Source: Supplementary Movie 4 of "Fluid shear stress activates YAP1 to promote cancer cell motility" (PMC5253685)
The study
The authors culture human prostate cancer cells on collagen-coated soft PDMS in microfluidic channels, expose them to fluid wall shear stress like that in lymphatic vessels or keep them static, and test what the transcriptional co-activators YAP1 and TAZ do in the response.

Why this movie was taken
It is the flow condition of a pair; the other movie is the static control. PC3 cells were transfected with 8xGTIIC-DsRed-Monomer, a fluorescent reporter of YAP1/TAZ-TEAD transcriptional activity, and imaged 72 h later under laminar flow of medium at 0.05 dyne/cm2. Single panel, DsRed channel only, shown with a rainbow lookup table: colour codes intensity (dark blue low, through green and yellow, to red high), not different markers. Methods: one frame every 5 min for 16 h, which fits the 193 frames; the caption says 5 h, so the total duration is uncertain. Playback 10 frames per second. No clock or scale bar in the frames.

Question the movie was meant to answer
Does YAP1/TAZ-TEAD reporter signal in the cells change over time during exposure to flow, and if so when and in which cells?

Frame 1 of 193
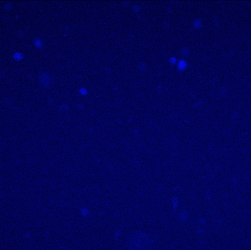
PC3 prostate cancer cells sit on collagen-coated soft PDMS in a channel, where medium flowing over them applies a weak, lymphatic-like drag. In other work, YAP1 and TAZ shuttle between cytoplasm and nucleus: LATS kinases phosphorylate them and hold them in the cytoplasm, whereas actin tension and adhesion favour nuclear entry, and soft substrates usually keep activity low. Lacking DNA-binding domains of their own, they act through TEAD proteins, which here bind eight GTIIC sites driving DsRed-Monomer. The experiment asks whether flow pushes this switch on. The reporter will lag behind it, because DsRed must be transcribed, translated and matured, and it then persists, so brightness reports accumulated transcription rather than YAP1/TAZ location.

At the start, TEAD-driven output is low throughout the population. Only about half a dozen compact, roundish cells rise clearly above background, all still near the bottom of the intensity scale, including two close neighbours of unequal brightness; others are barely detectable. These differences could reflect basal YAP1/TAZ activity, but after transfection they may equally reflect plasmid dose, and the faintest signals could be autofluorescence or out-of-focus cells. Untransfected or inactive cells are invisible in this channel, so dark areas need not be empty. This low baseline leaves ample room for an increase.

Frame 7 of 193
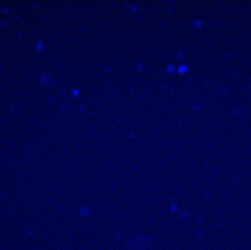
TEAD-driven output has barely risen in the population; what changes over this interval (about 30 min at the 5-min spacing) is mostly how cells sit and move. The rounded cell below the left-hand group draws into a smaller, brighter spot as it shifts sideways, and an elongated, faint cell near the bottom also condenses into a compact spot. Rounding piles existing DsRed into a smaller, thicker body, so these gains need not mean new transcription, for which half an hour is short anyway. Summed over each whole cell, DsRed is up by only about 13% in most measurable cells, including both members of the close pair, while the background is still settling downward, so this is too small to assign to YAP1/TAZ.

One of the brighter cells, at the far left, creeps, pauses, then disappears abruptly between consecutive frames. Loss of adhesion and removal by flow is the likeliest reason, since DsRed turnover or bleaching would fade it gradually. The other cells move in different directions or stay put, which suggests active migration more than passive drag.

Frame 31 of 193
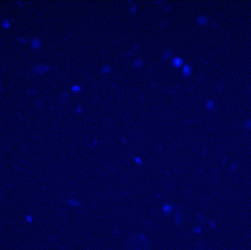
TEAD-driven output now begins to climb, unevenly. Over about 2 h (at 5-min spacing), several barely detectable cells become distinct: one in the centre, one right of it, and others near the left edge. Summed over each cell, DsRed rises in nearly every cell that can be followed, most steeply in the faint ones. In the close pair, which swings around itself, the smaller member gains about 85% while the larger gains only about 15% at an unchanged size. Background does not rise, which argues against a general illumination shift.

The gradual gain suits DsRed accumulating and maturing from newly or previously made transcripts. YAP1/TAZ activation by flow could drive it, but ongoing expression after transfection could too, which only the static control can separate.

Shape still confounds peak brightness: the lower cell that had condensed spreads and dims, then compacts and brightens again. The right-hand riser is not explained that way: it rounds up, yet its footprint nearly doubles and its total DsRed about triples. Several others, including two of the initially brighter cells, show little or no gain. The pair's rotation without separating suggests active migration, possibly with cell contact.

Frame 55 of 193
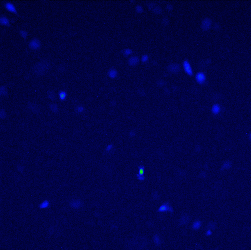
TEAD-driven output keeps climbing over these 2 h (5-min spacing), now with a wide spread between cells. Summed over each cell, DsRed rises by about two-thirds in the typical cell and in over nine of ten that can be followed. Cells that brighten without shrinking show it plainly: the smaller member of the close pair, which now matches its partner, the cell below them, and the central cell. Several faint cells above centre also become distinct. This fits continued DsRed accumulation, although ongoing expression after transfection remains an alternative to flow-driven YAP1/TAZ activation.

The cell below centre is the outlier. It stretches, contracts abruptly, then brightens to mid-scale in a tiny core beside a dimmer body. The contraction accounts for the first jump in peak, since the total hardly changes then, but over the interval its total DsRed more than triples while its footprint doubles. It is therefore among the fastest accumulators here, with rounding, aggregation or stress shaping where the signal sits; a stressed cell's autofluorescence cannot be excluded. The lower cell again dims on spreading and brightens on contracting.

The pair now elongates in turn and pulls slightly apart, so any contact was loose. Several cells shift rightward, but one bright cell moves left, again favouring active migration over passive drag.

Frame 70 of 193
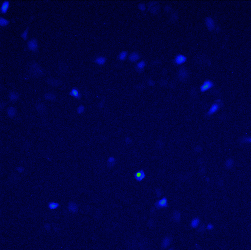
TEAD-driven output keeps rising over these 75 min (5-min spacing): summed over each cell, DsRed increases by roughly 30% in the typical cell and in nearly all that can be followed, although peak brightness follows cell shape. The top-left cell and the lower cell near the bottom brighten as they compact midway, then dim again as they elongate or loosen, so those peaks are probably redistributed DsRed. The right-hand member of the close pair stays brighter after it narrows, and its total rises by about a third, so that gain is more than shape. The central cell changes little. The pattern is steady reporter accumulation rather than a synchronous YAP1/TAZ surge.

The cell with the intense core keeps it at mid-scale while the body draws in around it and brightens, and its total DsRed also rises by about a third. It neither fragments nor detaches, which makes rapid death less likely; a DsRed aggregate or inclusion is possible, and so is stress.

The pair now parts decisively, its members crawling in opposite directions. The central cell moves left while the left-hand bright cell moves right, so weak flow imposes no common heading.

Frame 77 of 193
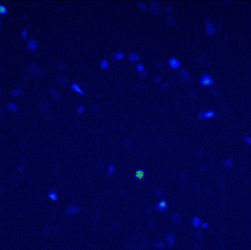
TEAD-driven output shows no general step over these 35 min (5-min spacing), though DsRed summed over each cell creeps up by about 8% in most; the striking change is inside the cell with the intense core. The compact core persists for the first 15 min, then within about 10 min it is replaced by patchy, mid-scale signal across the whole cell. The peak falls by about a quarter while the cell's total DsRed stays the same, so the reporter redistributed rather than being newly made. A core that disperses this readily is unlikely to be a stable inclusion.

The top-left cell also brightens as it rounds, and the cell below and to the right of the core cell develops a brighter centre as it compacts. Conversely, the left-hand bright cell loses its bright centre as it stretches into a spindle. At the right, the lower bright cell dims while it turns, then brightens as its body contracts away from a fainter protrusion. Cell shape therefore dominates peak brightness, making these peak gains weak evidence for flow-induced YAP1/TAZ activation.

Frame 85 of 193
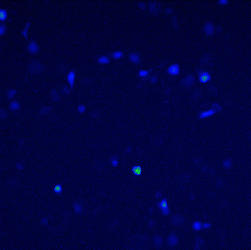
TEAD-driven output takes no sudden step over these 40 min (5-min spacing), but summed over each cell DsRed still rises by about 10% in most, while the cells reshape as they migrate. The left-hand spindle cell shows a full repolarisation: it retracts into a compact, brighter body, extends a faint protrusion along a new axis, then shifts its bulk into it, leaving a tapered tail. Its peak climbs by about half and fades again within about 20 min as it re-extends, far more than its total DsRed changes. That reversal fits DsRed piling up in a thicker body, probably through actomyosin contraction, rather than a pulse of TEAD transcription.

The former core cell behaves differently, keeping its patchy, mid-scale signal as its outline changes. Its DsRed content is high but now nearly flat, so its net accumulation has slowed; the cause remains unresolved. The lower-left cell brightens as it rounds, while the lower right-hand cell loses its bright centre on stretching.

Cells also enter at the top and left edges and one leaves at the right, so the number of visible positive cells can change without switching of YAP1/TAZ.

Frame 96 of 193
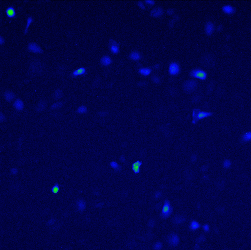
TEAD-driven output rises across most of the population over this interval (about 55 min): summed over each cell, DsRed gains about 14% in the typical cell, in faint and bright cells alike. Some peak gains do not follow compaction either. The lower right-hand cell replaces its narrow shape with a broad, thin protrusion opposite a tapered tail, yet its body gains a brighter centre and its total rises by about a quarter. Its upper neighbour lengthens while keeping its bright core. The top-left cell, clear of the edge, brightens while still spindle-shaped, then brightens further as it rounds. New DsRed accumulation is therefore likely, with local thickening around the nucleus adding to the peaks.

Elsewhere shape still matters: the left-hand cell withdraws its tail within about 10 min and brightens, fades, then brightens again as it turns. The lower cell peaks when compact and dims on re-extending. The former core cell stays patchy and bright.

Faint cells remain faint because they started low, not because they stand still. Unequal plasmid dose or unequal YAP1/TAZ activity could explain the spread, and only the static control can show whether flow contributes.

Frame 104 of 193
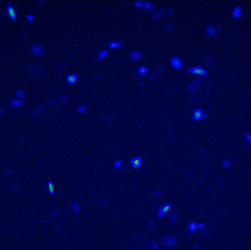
TEAD-driven output shows no population-wide step over these 40 min (5-min spacing); DsRed-positive cells mostly run through migration cycles. The lower right-hand cell resolves the polarity I described: it pulls in its tapered tail and draws its bulk into the side where the broad protrusion lay, ending compact with a brighter centre. Its total DsRed barely changes, so that brightness is mainly thickening. The left-hand cell retracts, rounds within about 20 min and moves off, while the small tailed cell near the top-left withdraws its tail.

The top-left and lower-left cells stretch from round to spindle and lose nearly a fifth of their peak, and the upper right-hand cell's core dims as that cell lengthens. In all three the DsRed summed over the cell stays level, so the loss is redistribution over a flatter body and not reporter decay. It also shows that peak brightness under-reports how much DsRed an extended cell holds.

The former core cell rounds and regains a bright centre inside a dimmer, patchy rim. Its DsRed distribution is therefore reversible, probably following cell thickness or internal exclusion by organelles, rather than reporting a new YAP1/TAZ pulse.

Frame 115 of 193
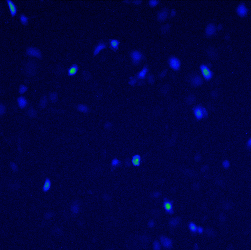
TEAD-driven output shows no common step over these 55 min (5-min spacing), but DsRed summed over each cell edges up by about 8% in most, and the left-hand cell offers a fair comparison. It stretches from its compact shape, pushes out a side protrusion, then within about 20 min gathers into a compact body displaced toward the protrusion's side. Its footprint is close to the earlier compact state, yet its core is brighter and its total is up by about 10%, so thickening adds to a modest gain of new DsRed.

The lower cell dims when extended, brightens on rounding, loosens and rounds again, which is too fast and reversible for reporter turnover. The central cell's upper neighbour also brightens as it rounds, while the lower right-hand cell loses its bright centre as it broadens. The lower-left cell breaks the pattern: it lengthens, then shortens without regaining its peak, so length alone is a poor guide to thickness.

The upper right-hand cell swings its long axis while keeping its core and gains about 15% in total, whereas the former core cell stays bright. Cell axes remain mixed, so this weak flow imposes no evident alignment.

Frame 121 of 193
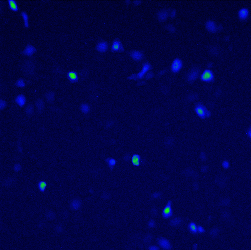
TEAD-driven output shows no common step over these 30 min (5-min spacing), and the left-hand cell shows how far shape alone can move the signal. It spreads from its compact form within about 5 min, its DsRed turning dimmer and patchy, stays broad for some 20 min, then contracts abruptly to a small, bright body displaced from where it began. Slow spreading and rapid contraction would suit actomyosin tension, but here both transitions are fast, so only redistribution of existing DsRed fits. The lower-left cell likewise brightens only once its spindle rounds up at the end.

The upper right-hand cell is more informative: it shortens and broadens, yet its bright core enlarges, so it clearly holds a high DsRed load, though thickening may contribute. The lower cell dims on stretching, then regains a bright core while still drawn out into a taper at one end, so a cell can thicken locally without rounding. The former core cell stays patchy and bright through an indentation of its side, consistent with stable DsRed rather than renewed YAP1/TAZ activity.

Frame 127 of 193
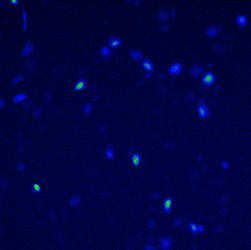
TEAD-driven output shows no population-wide step over these 30 min (5-min spacing), but one cell above centre shows how tail release alone can raise its signal. Its long tail shortens and narrows over about 20 min, then vanishes within one 5-min interval as a bright core appears in the body. Rear adhesions probably gave way under actomyosin tension, drawing DsRed into a thicker cell; new reporter could not accumulate that fast. The cell then lengthens roughly perpendicular to its former tail.

The lower cell moves its bulk toward its tapered end, so that taper was probably a leading protrusion. It keeps a strong core as it shortens. The left-hand cell likewise stays bright while travelling and swinging its long axis, supporting a high DsRed load without proving a fresh rise. The lower-left cell dims while narrow, then brightens on compacting, whereas the former core cell is essentially unchanged. Cells at the top-left and right leave the field, again without implying reporter loss.

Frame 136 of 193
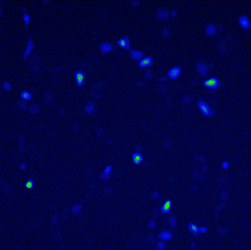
TEAD-driven output shows no common step over these 45 min (5-min spacing), but DsRed summed over each cell rises by about 9% in most, and the upper right-hand cell makes the accumulation visible. Its core brightens as the cell lengthens and swings its axis, so it gains peak signal without rounding. Its footprint does not shrink and its total rises by about a tenth, so thickening alone does not explain the gain.

The cell just left of the former core cell shows a complete change of direction. It gathers its body within about 10 min, sends a thin protrusion away from its old extension, then moves its bulk into it, ending with a broad, dim front and a narrower, brighter rear. This probably reflects a new actin-driven front followed by rear contraction, with DsRed appearing dimmer where the cell is flat.

The lower-left cell dims while narrow and brightens on compacting, with its total unchanged, and a faint spindle near the left edge gains a core as it shortens. The lower cell rounds, then lengthens yet stays bright, suggesting a sustained DsRed load. The former core cell regains its bright centre within a patchy rim, again reversible rather than a new YAP1/TAZ pulse.

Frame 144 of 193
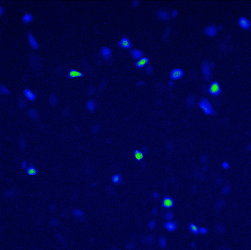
TEAD-driven output still shows no common step over these 40 min (5-min spacing), but several strongly positive cells now hold bright DsRed through different shapes. The left-hand cell withdraws its taper within about 15 min, rounds, then lengthens across its former axis while staying bright. The rounding gain is too fast for synthesis, but its retention on lengthening contrasts with earlier dimming and suggests a larger DsRed load, unless the cell remains thick.

The upper right-hand cell turns and broadens as its bright core enlarges, and the lower cell does likewise as it rounds. The former core cell fills in more evenly. These changes are compatible with slow accumulation, though thickening may contribute.

The cell left of the former core cell abandons the broad front I described, extends a dim region on another side, then gathers toward it and brightens, so that front was short-lived. The lower-left cell migrates beside a faint neighbour and loses some peak as it widens, while the lower right-hand cell dims on broadening. YAP1/TAZ activity thus remains unresolved from shape.

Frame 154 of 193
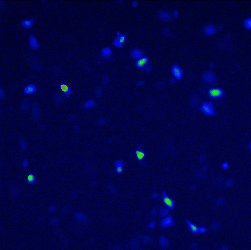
TEAD-driven output shows no common step over these 50 min (5-min spacing), though DsRed summed over each cell rises by about 8% in most, and the left-hand cell reaches the highest peak I have noted so far. It rounds within 10 min, stretches into a taper, then gathers within about another 10 min into a compact body displaced along that axis. Its core rises above its level in the first rounding, then stays high as it shrinks further and trails a dim extension. Its total gains less than a tenth, so a taller cell holding an already large DsRed load is likelier than a YAP1/TAZ pulse.

The lower-left cell follows the same cycle: it dims as a spindle, contracts abruptly and leaves its faint neighbour, so that association was brief. Its peak overshoots at the contraction, then settles by the end as the body relaxes slightly. The sudden brightening therefore reflects compaction rather than a burst of new reporter.

The lower cell elongates without losing its bright core, and the upper right-hand cell keeps its core while turning. These retained signals favour accumulated reporter. The cell left of the former core cell again forms a broad dim lobe ahead of a bright rear.

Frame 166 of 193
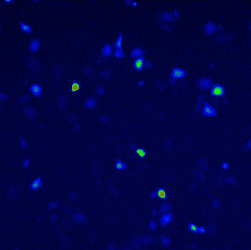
TEAD-driven output shows no common step over this hour (5-min spacing), although DsRed summed over each cell still creeps up in most, and the left-hand cell tests my reading of its record peak. It stretches over about 20 min, losing that peak and becoming patchy, then compacts and regains it within another 20 min. Its peak swings by about half while its total changes by little more than a tenth, so this is redistribution of stable DsRed, not a YAP1/TAZ pulse. Even stretched, it stays mid-scale, supporting a large accumulated load.

The lower cell now reaches a similar peak: it thins and dims slightly, then contracts within about 20 min, drawing its body toward a faint neighbour. Actomyosin contraction probably thickens it, adding to DsRed already accumulated. Conversely, the lower-left cell dims as it becomes tapered, with its total unchanged, and a cell near the top loses its bright core on stretching into a narrow body with a broad end.

The upper right-hand cell keeps its core as it rounds, and the former core cell stays evenly bright. The cell left of the latter withdraws its broad lobe and extends another sideways, so its fronts remain short-lived.

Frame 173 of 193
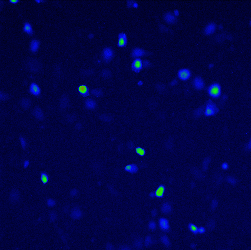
TEAD-driven output shows no common step over these 35 min (5-min spacing), but the lower-left cell gives a useful test. It stays dim and tapered for about 10 min, then contracts and brightens within one 5-min interval, too fast for synthesis. It next lengthens into a narrow spindle yet keeps its bright core. Its total DsRed stays level throughout and the spindle covers less area than the dim, tapered shape did, so the core survives because the cell stays narrow and thick, not because more reporter was made.

The left-hand cell elongates, extends a dim protrusion and loses little of its peak before gathering into a round body displaced toward it. The cell near the top retracts its broad end and regains a bright core, so that loss was redistribution. The lower cell loses some peak on lengthening but stays bright.

The cell left of the former core cell keeps its sideways front and crawls that way, bright rear behind a broad, dim front, so not all its fronts are short-lived. These cycles probably reflect actomyosin-driven migration rather than YAP1/TAZ pulses.

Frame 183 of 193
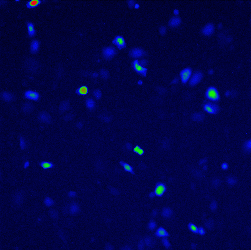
TEAD-driven output shows no common step over these 50 min (5-min spacing). The brightest cell now in view migrates in from the top edge already near the top of the scale, so its arrival is not YAP1/TAZ switching on here. A bright neighbour leaves across the same edge, so a whole-field average would be misleading.

The left-hand cell stretches for about 10 min, then rounds, keeping its near-record core throughout. In its earlier stretch it lost that peak, so more DsRed may have accumulated, although this stretch is shorter and the cell may stay thicker. The lower-left cell also stays bright as it rounds and lengthens along a new axis.

The cell left of the former core cell gathers into its broad front within about 10 min, then sends a taper the opposite way and becomes a spindle, so that direction did not last. The former core cell stays bright despite a waist, which alone is no evidence of division.

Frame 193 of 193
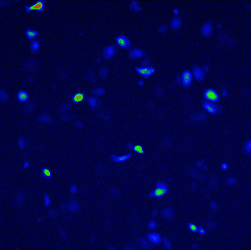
TEAD-driven output ends with no common step over these last 50 min (5-min spacing), though DsRed summed over each cell still rises by about 5% in most. Two cells show again that peak is not content. The left-hand cell loses its peak as it lengthens, then regains it within about 15 min on rounding, while its total does not fall. The lower-left cell loosens and dims within 10 min, then compacts and brightens again as it moves away, its total unchanged. DsRed redistribution explains both, and the left-hand cell's load remains large even when extended.

The former core cell loses its waist and remains one body, so no division followed. Its left neighbour gathers briefly, then extends away from it and dims. The top-edge cell keeps its intense core while stretching.

Across the movie, the low baseline gives way to a bright minority among many dim cells. The dim cells rise too: every cell measurable at frame 31 and still in view now holds more DsRed, typically about five times as much, though a few early bright cells flatten out. This fits gradual, widespread but unequal reporter accumulation, without a synchronous YAP1/TAZ surge. Plasmid dose and cells entering confound the field-wide picture, and attributing any rise to flow requires the static control.

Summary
PC3 cells use YAP1 and TAZ to turn mechanical and adhesive cues into TEAD-dependent transcription. DsRed reports that output late and cumulatively, because it must be made, mature and then persists. Times assume 5-min spacing; if the movie lasts 5 h, they shrink about threefold.

At the start, about half a dozen cells were weakly positive. From the first hours to the end, DsRed summed over each cell rose in most cells that could be followed, faint and bright alike, without a synchronous step. Between 2.5 h (frame 31) and 16 h the typical cell gained about fivefold, ending as a bright minority among many dim but also rising cells.

Meanwhile, cells repeatedly stretched, contracted and changed direction. Peak brightness often swung by half within 5–20 min while the whole-cell total barely moved, so DsRed redistribution overlay a steadier accumulation.

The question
Yes, reporter signal rises gradually, first clearly between frames 7 and 31, and continues to the end. Frames 1, 31, 77, 115, 154 and 193 show this best. The largest gains are in the left-hand, upper right-hand and lower cells and two cells above centre; the upper right-hand cell is most convincing, because its bright region enlarges as well as intensifies. The former core cell climbs steeply until about frame 75, then flattens; the lower right-hand cell flattens after about frame 100.

A rise alone does not show that flow caused it, because the static control movie rises too. Summed over detected cells, signal grows about fifteenfold under flow and fivefold in static culture, and many more cells end bright under flow (17 against 6). Per-cell fold gain from frame 31 is about 5.3 under flow (20 cells) and 3.1 in static (11 cells), a difference that is suggestive only; from frame 77 the folds are similar (2.2 and 1.9). Flow may therefore add to ongoing expression after transfection, mainly early. With one field each, unknown plasmid dose and display scaling, and cells entering (notably the top-edge cell, frame 183), this comparison is not decisive.

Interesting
Cells cycle between spread and compact forms, with rapid brightening on compaction (frames 115–127 and 166–173). Actomyosin contraction probably drives this. I am confident of the link between shape and peak brightness, less so of the mechanism. A constitutive second fluorophore, volumetric imaging and myosin inhibition would test it.

Cells move about twice as far per hour as in the static movie, but in mixed directions with reversing fronts (frames 55–70 and 136–183) and at most a slight net drift. Flow probably stimulates migration without steering it, as reported for breast cancer cells at the same shear (PMC9065582), where the authors also recall that YAP was needed for faster prostate cancer cell movement under flow. Tracking both conditions against the known flow direction, across several shear levels and with YAP1/TAZ depleted, would test this.

The cell below centre replaces a compact core with patchy signal within about 10 min at constant total (frames 70–77), then later regains a core reversibly. Changes in thickness, organelle exclusion or stress could explain it; my confidence is low. The static movie also contains one compact, very bright cell, so such cells need not depend on flow. Confocal imaging with nuclear, membrane and viability markers would distinguish the explanations.

